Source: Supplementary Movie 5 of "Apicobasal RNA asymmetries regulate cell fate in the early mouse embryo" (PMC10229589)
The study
The authors film live mouse preimplantation embryos (wild-type FVB/N) to follow where RNA lies inside blastomeres, how it is transported, and whether this matters for development.

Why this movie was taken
It examines RNA together with LAMP1-labelled vesicular structures (LAMP1 is an endo/lysosomal membrane protein). No drug or knockdown is described. Red/orange: RNA, stained with a live RNA-selective dye (F22 is the paper's red dye). Green: LAMP1-3xeGFP. White: BFP-Utrophin, which labels filamentous actin and is used to show cell borders. Red and green overlap looks yellow. The movie is a 3D view labelled first 8-cell stage, later 16-cell stage; a playback shows one cropped cell with pink arrowheads marking vesicular-like structures. In outer cells, apical means the side facing outside the embryo; basal is the opposite side. The clock (h:min:s) runs from 00:00:00 to 09:39:25 in the last frame; the frame interval is not stated. Scale bars: 10 µm (whole embryo), 5 µm (cropped cell).

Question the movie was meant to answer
How are RNA and LAMP1-labelled structures distributed within the cells, does either distribution change over time, and are the two related?

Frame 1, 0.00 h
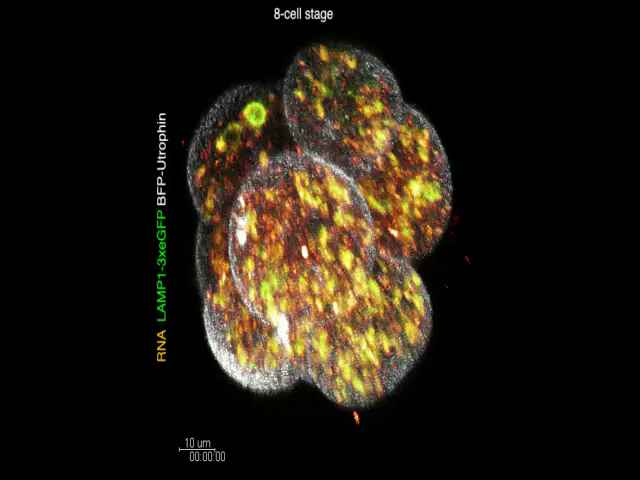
This is a mouse embryo at the 8-cell stage, when the blastomeres normally compact and polarise: E-cadherin flattens them against one another, and each outer face builds an apical domain. The next divisions then give outer cells, which mostly become trophectoderm, and inner cells, which can form the inner cell mass. Late endosomes and lysosomes, carrying LAMP1 in their membranes, degrade and recycle material. In other cell types, RNA granules can also ride on them along microtubules. The movie asks whether RNA and these organelles keep company, and whether either takes up an apical-basal bias by the 16-cell stage.

At the start, the embryo looks little compacted, since its blastomeres still bulge as separate domes with deep clefts between them, outlined by Utrophin-labelled cortical actin. Actin is especially dense at a few cell contacts and along one outer cortex. RNA and LAMP1 structures are scattered through the cytoplasm with no consistent apical or basal bias. Many LAMP1 patches overlap RNA signal, while numerous smaller RNA spots carry little LAMP1. One blastomere holds a large vesicle, several micrometres wide, with LAMP1 around its rim and RNA signal overlapping it. Overlap in a 3D view can be superposition, and acidic lysosomes might trap the dye, so RNA transport on these vesicles is not yet shown.

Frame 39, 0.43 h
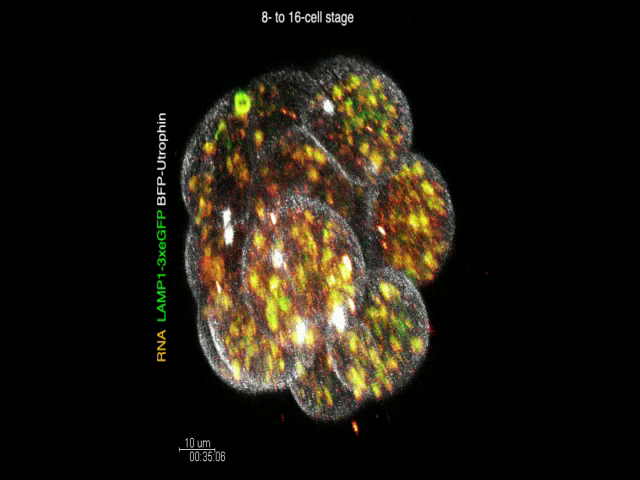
The blastomeres are dividing from the 8- to the 16-cell stage, and their RNA and LAMP1 structures are being shared out between daughters. About 9 minutes in, one outer blastomere shows a broad band of Utrophin-labelled F-actin, probably its contractile ring. By 17.5 minutes two more cells are furrowing: a nearly complete actin ring encircles the large central dome, seen almost end-on, and a dense band cuts off the inner side of a lateral outer blastomere. By 26 minutes the first band has narrowed to a compact focus, while the other two have faded beside smaller, rounded daughters, as expected when actomyosin closes a furrow. By 35 minutes a new focus lies on the central dome. At least three divisions therefore overlap closely. Some of the dense actin foci were already present at the start, so they may be remnants of divisions completed earlier, though no bridge is resolved.

Mixed RNA-LAMP1 patches appear throughout the newly separated cells, with no consistent apical or basal bias, so scattered organelles could be inherited simply by being cut off with the surrounding cytoplasm. The large LAMP1-rimmed vesicle persists through this remodelling, now close to its cell's outer cortex, but cell shape change could account for that position without directed transport.

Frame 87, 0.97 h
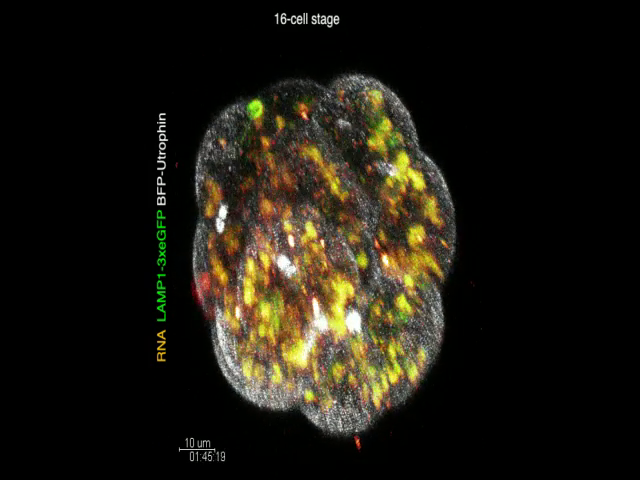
The new 16-cell embryo is compacting: daughters that rounded up for division now spread against one another. Between about 44 and 70 minutes the deep clefts become shallow, and by 1 h 45 min the separate domes share a much smoother outer contour, probably through renewed cadherin adhesion and cortical tension. The bulging I first read as little compaction may therefore have been partly mitotic rounding.

Several compact Utrophin-labelled actin foci persist long after the furrows closed, while one in an upper cell fades. They fit lasting cytokinetic bridges or their remnants better than contracting rings, although no bridge is resolved.

Mixed RNA-LAMP1 patches become fewer and coarser in some cells, suggesting clustering or fusion. Some outer cells now have an actin-rich apical margin with few patches, perhaps an early basal shift, but patches still reach the outer side elsewhere, and flattening or the viewing angle could contribute. RNA and LAMP1 change together here, without showing which moves the other. The large LAMP1-rimmed vesicle remains near the outer surface.

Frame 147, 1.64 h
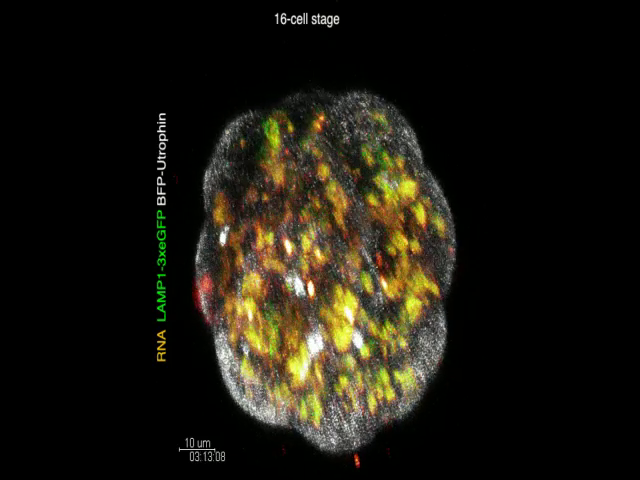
The 16-cell embryo has largely finished compacting. Its overall outline barely changes between 1 h 45 min and 3 h 13 min, although the upper outer dome still flattens by a few micrometres and blastomere boundaries remain recognisable. Adhesion and cortical tension have probably come close to balance. Most Utrophin-labelled actin foci persist but shrink or become more diffuse, consistent with division remnants being gradually dismantled.

The large LAMP1-rimmed vesicle keeps its round form until about 2.5 h, then elongates, loses its clear rim and extends inward as an irregular body. It may be fusing, tubulating or collapsing; squeezing by the flattening cell is also possible. While still round it is LAMP1-rich and RNA-poor: at 2 h 38 min its RNA-to-LAMP1 signal ratio is about half that of the surrounding patches. A weak RNA signal still follows its rim, so superposition alone is unlikely to explain the overlap, though dye in the membrane or spill-over between channels could. Its inner end then meets RNA-richer material as it elongates. LAMP1 membrane alone therefore does not guarantee much RNA.

Elsewhere, RNA and LAMP1 largely stay together in coarse patches. In the upper outer cell opposite this vesicle, patches thin out beneath the apical cortex while deeper ones remain, modestly supporting a basal shift. Patches elsewhere still approach the outer surface, so the bias is not embryo-wide.

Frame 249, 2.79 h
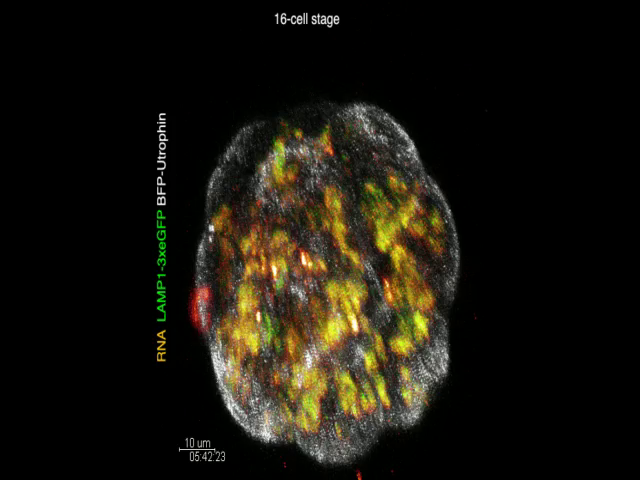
The 16-cell embryo has settled into interphase: compaction stays at its plateau, with shallow clefts still visible between domes, while the cells reorganise internally. The central Utrophin-labelled actin foci disperse over about 2.5 h, continuing the dismantling of probable division remnants. Compact, elongated RNA-bright bodies outlast them. Some could be midbodies, which contain RNA in other cells (PMC10654508), but no bridge is resolved. The brightest of them also carry strong signal in the Utrophin channel, as does a similar fragment lying outside the embryo, so broadly fluorescent debris or dye aggregates are equally possible.

RNA and LAMP1 patches gather into larger, more continuous clusters, gradually and together, as expected if organelles tether or fuse, or converge along microtubules. In the upper outer cell opposite the former large vesicle, the last patches near the apical cortex largely disappear while deeper clusters remain, strengthening the basal bias there. Lateral cells still hold patches near their outer surface.

The former vesicle shrinks, and an arc of actin appears around it, possibly a reshaping cell contact. At the embryo's flank, an RNA-positive body almost lacking LAMP1, perhaps a polar body, shows that RNA dye signal does not require LAMP1.

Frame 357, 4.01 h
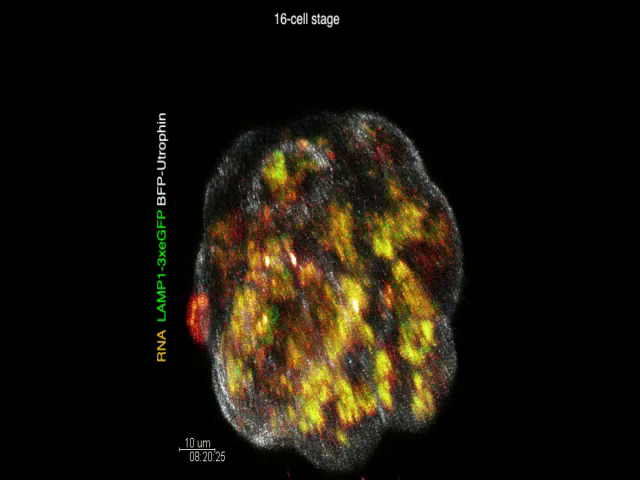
The 16-cell embryo remains in a quiet interphase from 5 h 42 min to 8 h 20 min by its own clock, with compaction static while organelles slowly consolidate. RNA and LAMP1 patches thicken together, especially in the lower cells, where they bend around darker pockets. Some pockets may be nuclei, but one contains Utrophin signal and may be a cell contact. Small LAMP1-only areas persist, so the association is still incomplete.

In the upper outer cell, coarse mixed patches stay deep, but small, mainly RNA spots appear near its apical side late on. The basal bias there therefore fits LAMP1-rich clusters better than all RNA. Diffuse RNA signal also rises in a lateral cell and the probable polar body brightens, so dye accumulation could contribute.

Several RNA-bright bodies persist. They could be long-lived midbodies, but their signal in the Utrophin channel as well leaves inert, broadly fluorescent material just as likely. The actin arc now encloses separate RNA-LAMP1 patches, favouring a cell boundary over a coat around the former vesicle.

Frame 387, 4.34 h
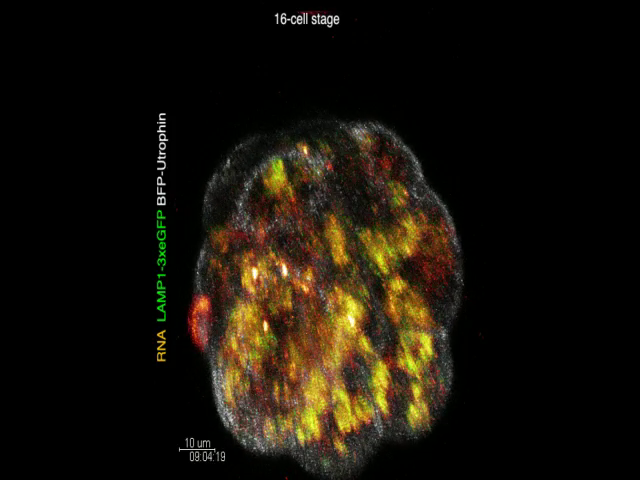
The 16-cell embryo stays in interphase, with its outline and compaction essentially unchanged, so shape change is unlikely to explain the small rearrangements inside. The coarse RNA-LAMP1 clusters keep their places over these 44 minutes, as expected if they are held by tethering or crowding rather than travelling steadily. Their local shapes still change: clusters in the upper lateral region loosen, and one there shifts toward more LAMP1, so earlier consolidation was not uniform.

Diffuse RNA signal with little LAMP1 meanwhile becomes more conspicuous on the outer side of the lateral cell and beneath the upper outer cell's apical cortex. It could be RNA free of these organelles, or dye still accumulating. The lowest outer cell and the upper-left one have little mixed signal beneath their apical cortex, which extends the basal bias of the mixed clusters beyond the upper outer cell. The bias therefore belongs to LAMP1-rich clusters more than to all RNA.

Three RNA-bright bodies keep their elongated form, and one sharpens, while a dimmer, mainly RNA body fades. Persistence this long after division suits midbody remnants, but equally suits inert, broadly fluorescent material.

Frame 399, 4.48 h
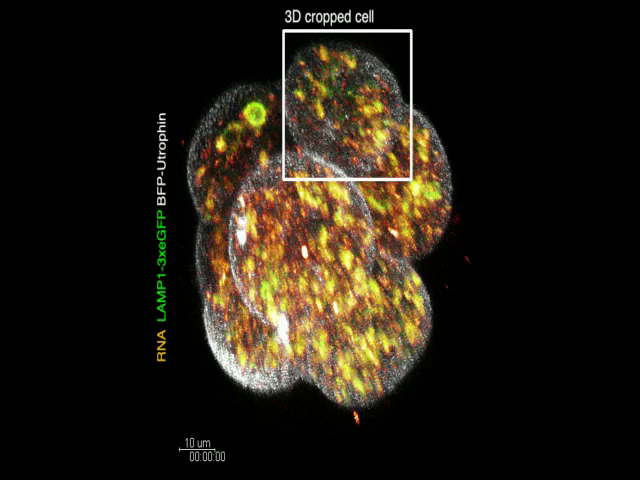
The embryo has not lost its compaction: the clock is back at 00:00:00, so this is the 8-cell starting state replayed to single out one outer blastomere. Beforehand, the 16-cell embryo showed no visible change at 9 h 04 min.

Set beside that late state, the starting cells hold many small RNA-LAMP1 patches spread through the cytoplasm. In the chosen blastomere, several mixed patches lie close beneath the apical actin cortex, with others deeper, and small RNA spots with little LAMP1 between them. This supports a real later change, from dispersed patches to coarser clusters that avoid the apical side in some outer cells. Division intervenes, though, so descent from this cell is not traced. The large LAMP1-rimmed vesicle belongs to its neighbour.

Compact RNA-bright bodies are already present here, so not all of them need come from the 8-to-16-cell divisions. Some could be remnants of earlier divisions, other RNA-rich bodies, or material that fluoresces in every channel, since the brightest show strong Utrophin-channel signal as well.

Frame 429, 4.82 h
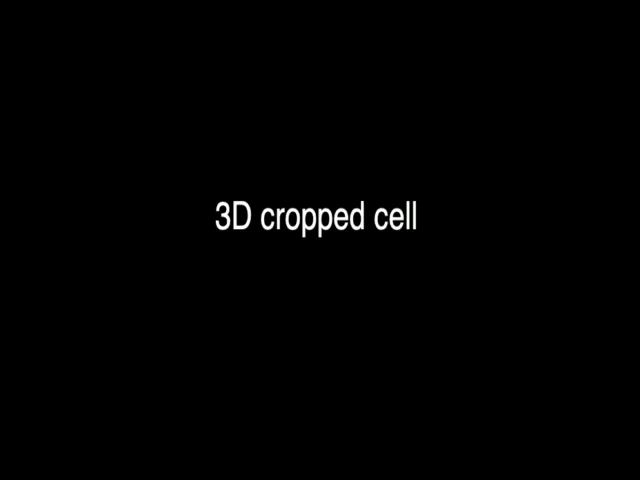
The embryo gives no new evidence here, because a title card introducing the single cropped cell replaces it; the loss of RNA, LAMP1 and Utrophin signal is an edit, not a change in the cells. The picture therefore stands as before: the chosen outer blastomere starts at the 8-cell stage with mixed RNA-LAMP1 patches both near its apical cortex and deeper, plus small RNA spots with little LAMP1.

Isolating this cell should remove overlap contributed by neighbouring blastomeres, although structures at different depths within it can still superimpose. If RNA really associates with the LAMP1 organelles, perhaps by tethering to their surface, the two should keep together as individual structures move or change shape. Merely sharing crowded cytoplasm would predict looser pairing. Co-movement would still not separate RNA carried on the membrane from RNA or dye held inside the organelle.

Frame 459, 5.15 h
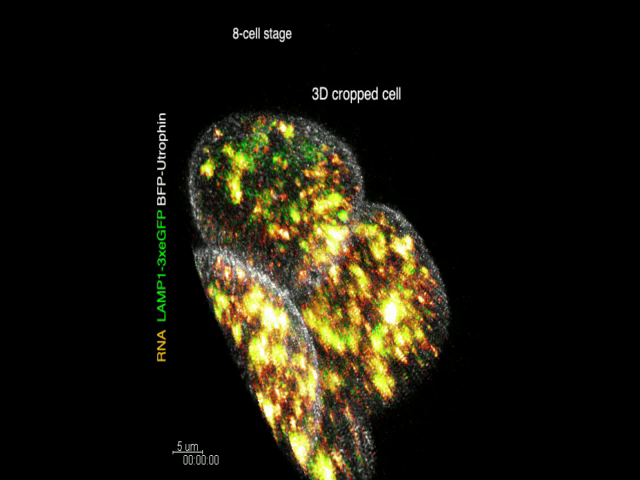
At the 8-cell start, the blastomeres hold much of their RNA signal together with LAMP1 organelles, but the pairing is partial. The closer view resolves coarse mixed patches, finer mainly RNA spots between them, and, in the upper cell, a fine scatter of LAMP1 with little RNA. This fits a mixed organelle population, perhaps with only some late endosomes or lysosomes binding or containing RNA, while other RNA stays free of them.

That upper cell has mixed patches just beneath its outer actin cortex and more toward its neighbours, so it shows no clean apical exclusion yet. Its darker pockets may be the nucleus or organelle-poor cytoplasm. Patches in the cell beside it look drawn out in parallel, probably axial blur in the tilted view rather than tubules or microtubule tracks.

Utrophin-labelled cortices outline parts of at least three blastomeres, so I was wrong that this crop isolates one cell; neighbours can still overlap. The clock has not advanced, so co-movement remains untested.

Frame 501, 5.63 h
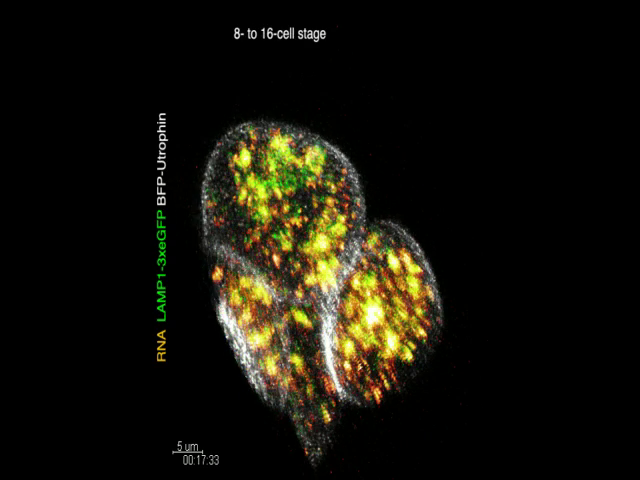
The blastomeres are dividing toward the 16-cell stage, and their RNA-LAMP1 organelles are rearranged while the pairing largely holds. By 17.5 minutes, a dense band of Utrophin-labelled actin cuts across the inner side of the right-hand cell, whose visible outer part is now a smaller dome about 19 µm wide, down from roughly 24 µm. In the whole-embryo view the same band forms at this moment as neighbouring cells furrow, so it is most likely this cell's contractile furrow. Dense actin along the lower-left cell's outer margin is part of the ring closing round the central blastomere. The lower-left region holds fewer large patches, perhaps from partitioning or from cells moving through the crop.

The upper cell stays rounded and shows no furrow in this view, although the whole-embryo view places a compact actin focus over it, so a division along the viewing axis is not excluded. Its mixed patches gather more in the interior and toward its neighbours, leaving a clearer zone along its left cortex, although several still lie near the top. Mitotic reorganisation could cause this without apical-basal transport. Coarse patches keep both signals through the rearrangement, which favours real association, but individual structures cannot be matched across the gap, and small, mainly RNA spots remain.

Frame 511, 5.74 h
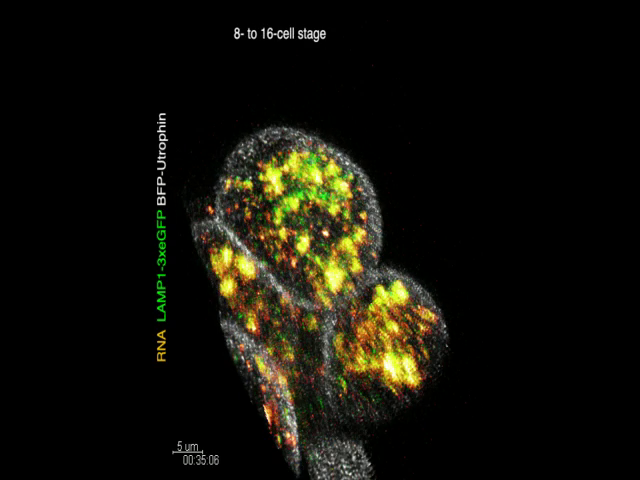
The blastomeres are finishing division and consolidating their RNA-LAMP1 organelles. The band on the inner side of the right-hand cell dims over these 18 minutes, leaving a thin border beside a smaller, rounder cell. The whole-embryo view shows the same fading, so a furrow has probably given way to a new cell boundary, although its final closure is not resolved.

In the upper cell, mixed patches draw inward from the outer cortex, leaving a clearer apical rim, widest at the top, while a large cluster stays toward the neighbours. In the right-hand cell, scattered patches gather into two groups at opposite ends, with finer, mainly RNA material between. Clustering by microtubule motors as the daughter enters interphase could produce this; no microtubules are labelled. Coarse clusters keep both signals as they regroup, strengthening the association, but the fine RNA left between them and the LAMP1-rich area inside the upper cell show that it remains partial.

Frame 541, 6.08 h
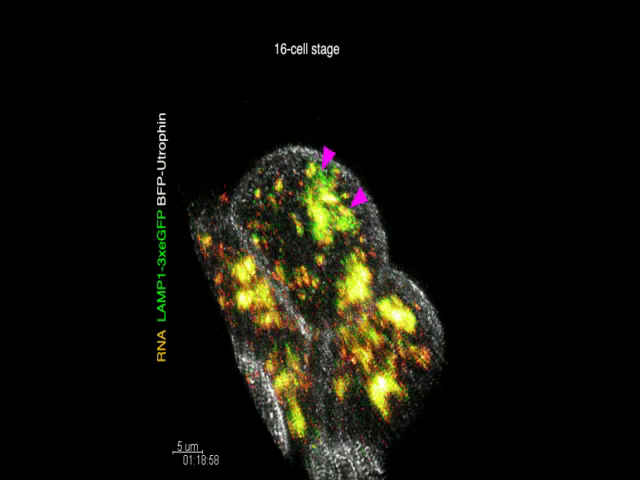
The upper outer cell gathers its scattered RNA-LAMP1 organelles into two main clusters over 44 minutes. One forms beneath the arrowheads from patches and the finer LAMP1 material around them, coalescing by about 1 h and then becoming denser and more elongated. The other thickens basally, beside the neighbouring cells. Between them the cytoplasm clears, leaving mostly small, RNA-dominated spots. A re-formed nucleus could occupy part of this space, and microtubule motors or organelle tethering could drive the gathering, but neither is labelled.

The arrowed cluster builds up on the apical side: signal within 3 µm of the apical cortex rises about threefold for LAMP1 and at least twofold for RNA, so the earlier clearing there was not a lasting retreat. The cluster's outer edge stays about 3 µm beneath the cortex while the dome itself sinks by 2-3 µm, so it is carried down with the flattening cell and shows no basal shift of its own yet. Both signals regroup together, supporting association, although the arrowed cluster keeps LAMP1-rich areas.

The right-hand cell's two clusters tighten without a furrow between them, as expected for organelles clustering in a single interphase daughter. Its cleft with the upper cell becomes shallower, as expected during renewed compaction.

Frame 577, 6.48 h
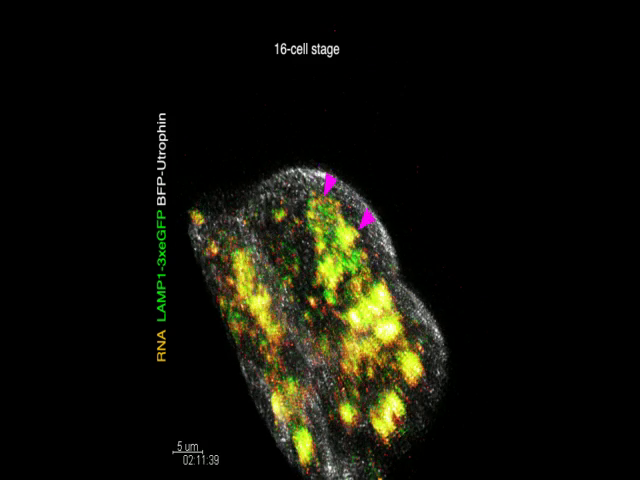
The 16-cell embryo keeps compacting while its outer cells gather RNA-LAMP1 organelles into fewer, larger masses. The upper dome flattens and its cleft with the right-hand cell becomes shallower, drawing the two cells' contents closer. Their neighbouring clusters meet by about 1 h 54 min and then look like one mass. No cortex is resolved between them, but they probably lie on either side of a contact, so this need not be organelle fusion.

Within the right-hand cell, diffuse, RNA-dominated material near the outer margin condenses into a compact, LAMP1-positive cluster between about 1 h 36 min and 1 h 54 min. RNA spots may be joining LAMP1 organelles there, although rotation could bring a different cluster into view.

The arrowed mass loosens instead into mixed patches separated by LAMP1-rich areas, stretching toward the basal cluster, so its earlier tightening was not permanent. Its upper end lies about 5 µm beneath the apical cortex, against about 3 µm before, so any basal retreat is still slight.

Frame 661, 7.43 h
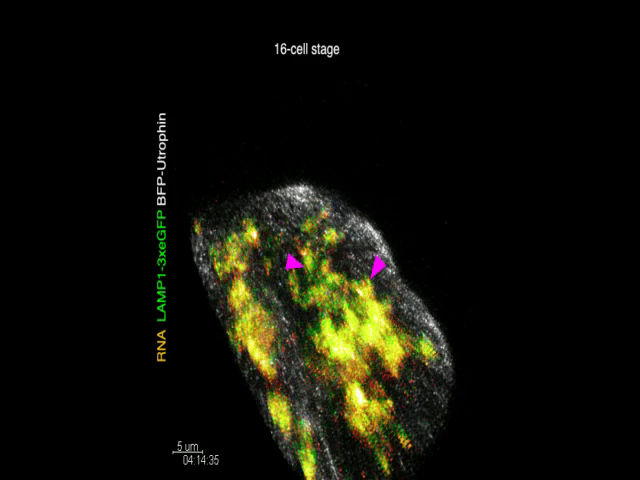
The upper outer cell moves much of its arrowed RNA-LAMP1 mass basally. Between about 2 h 11 min and 2 h 47 min the mass leaves the outermost 3 µm beneath the apical cortex, where LAMP1 and RNA signal fall several-fold. It then loosens and shifts inward, joining the deeper cluster by about 3 h 31 min; consolidation afterwards is slower. The arrowed material retreats several micrometres further than the apical cortex flattens, so compaction alone is an unlikely cause. This is the first clear basal shift in this cell, although rotation could still contribute. Microtubule motors could drive it, followed by tethering or fusion, but neither is labelled.

Small mixed patches remain beneath the apical cortex, so clearance is partial. The moving front stays LAMP1-rich until about 3 h 48 min, while RNA-dominated haze lies around the deeper mass. RNA and LAMP1 thus relocate together without matching completely. The mass may still span the contact with the right-hand cell, whose border remains unresolved.

The left-hand cell also coarsens its patches, but some stay near its outer end, so cells differ in their bias.

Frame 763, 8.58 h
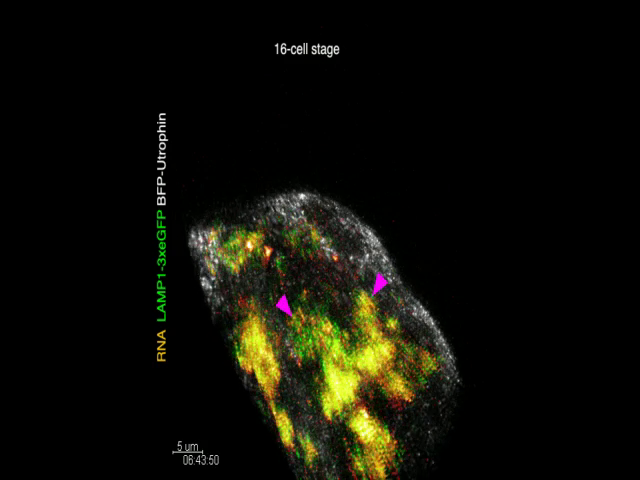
The upper outer cell keeps relocating its RNA-LAMP1 organelles basally, and a wide apical zone opens between the few patches left beneath the cortex and the deep mass. Between 4 h 15 min and 6 h 44 min the left arrowed front retreats by roughly 8-9 µm, while the apical cortex sinks only 1-2 µm, so flattening cannot explain it. This strengthens the basal shift. Deeper clusters move the same way, however, so rotation or bulk cytoplasmic flow may contribute. Such slow net movement is far below known motor speeds, fitting biased back-and-forth transport or displacement by an unlabelled nucleus.

The retreating front loosens into small mixed bodies within a LAMP1-rich mesh, while the deep mass stays dense, so the material behaves as clustered organelles rather than one fused body. The cleared zone retains sparse, mainly RNA specks, so RNA follows LAMP1 incompletely. The right arrowed cluster moves less.

In the left-hand cell, a gap widens between the apical patches and the deeper mass, but compact RNA-bright spots remain near its outer end.

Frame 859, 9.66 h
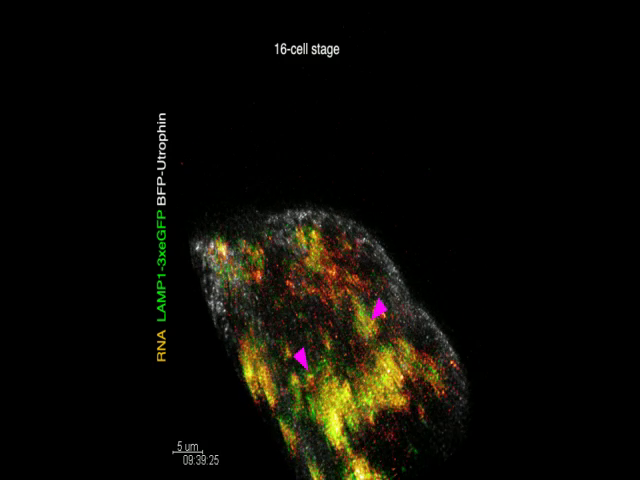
The upper outer cell finishes drawing its arrowed LAMP1-rich front basally, while RNA with little LAMP1 builds up behind it. The left front retreats quickly between about 7 h and 7 h 54 min, by 6-7 µm, then nearly stalls. Since 6 h 44 min it has moved 8-9 µm, while the apical cortex sank roughly 3 µm and the deep mass shifted less. This argues against flattening or whole-cell rotation alone and fits transport toward a dense, tethered basal cluster, though motors are unlabelled. The right cluster separates from that mass by about 8 h 11 min and stays higher, so neighbouring clusters do not move as one.

From about 7 h 20 min, mainly RNA material spreads beneath the apical cortex, joined by a few mixed patches. By the end RNA signal there has risen more than threefold and LAMP1 about twofold, while RNA in the deep mass falls slightly. It might be RNA released from, or never bound to, these organelles. Dye accumulation could still contribute, since RNA speckle also rises elsewhere, but a uniform rise in staining would not spare the deep mass. The apical clearing I described was therefore not lasting for RNA: most LAMP1-rich clusters and their RNA become basal, but a separate RNA pool does not.

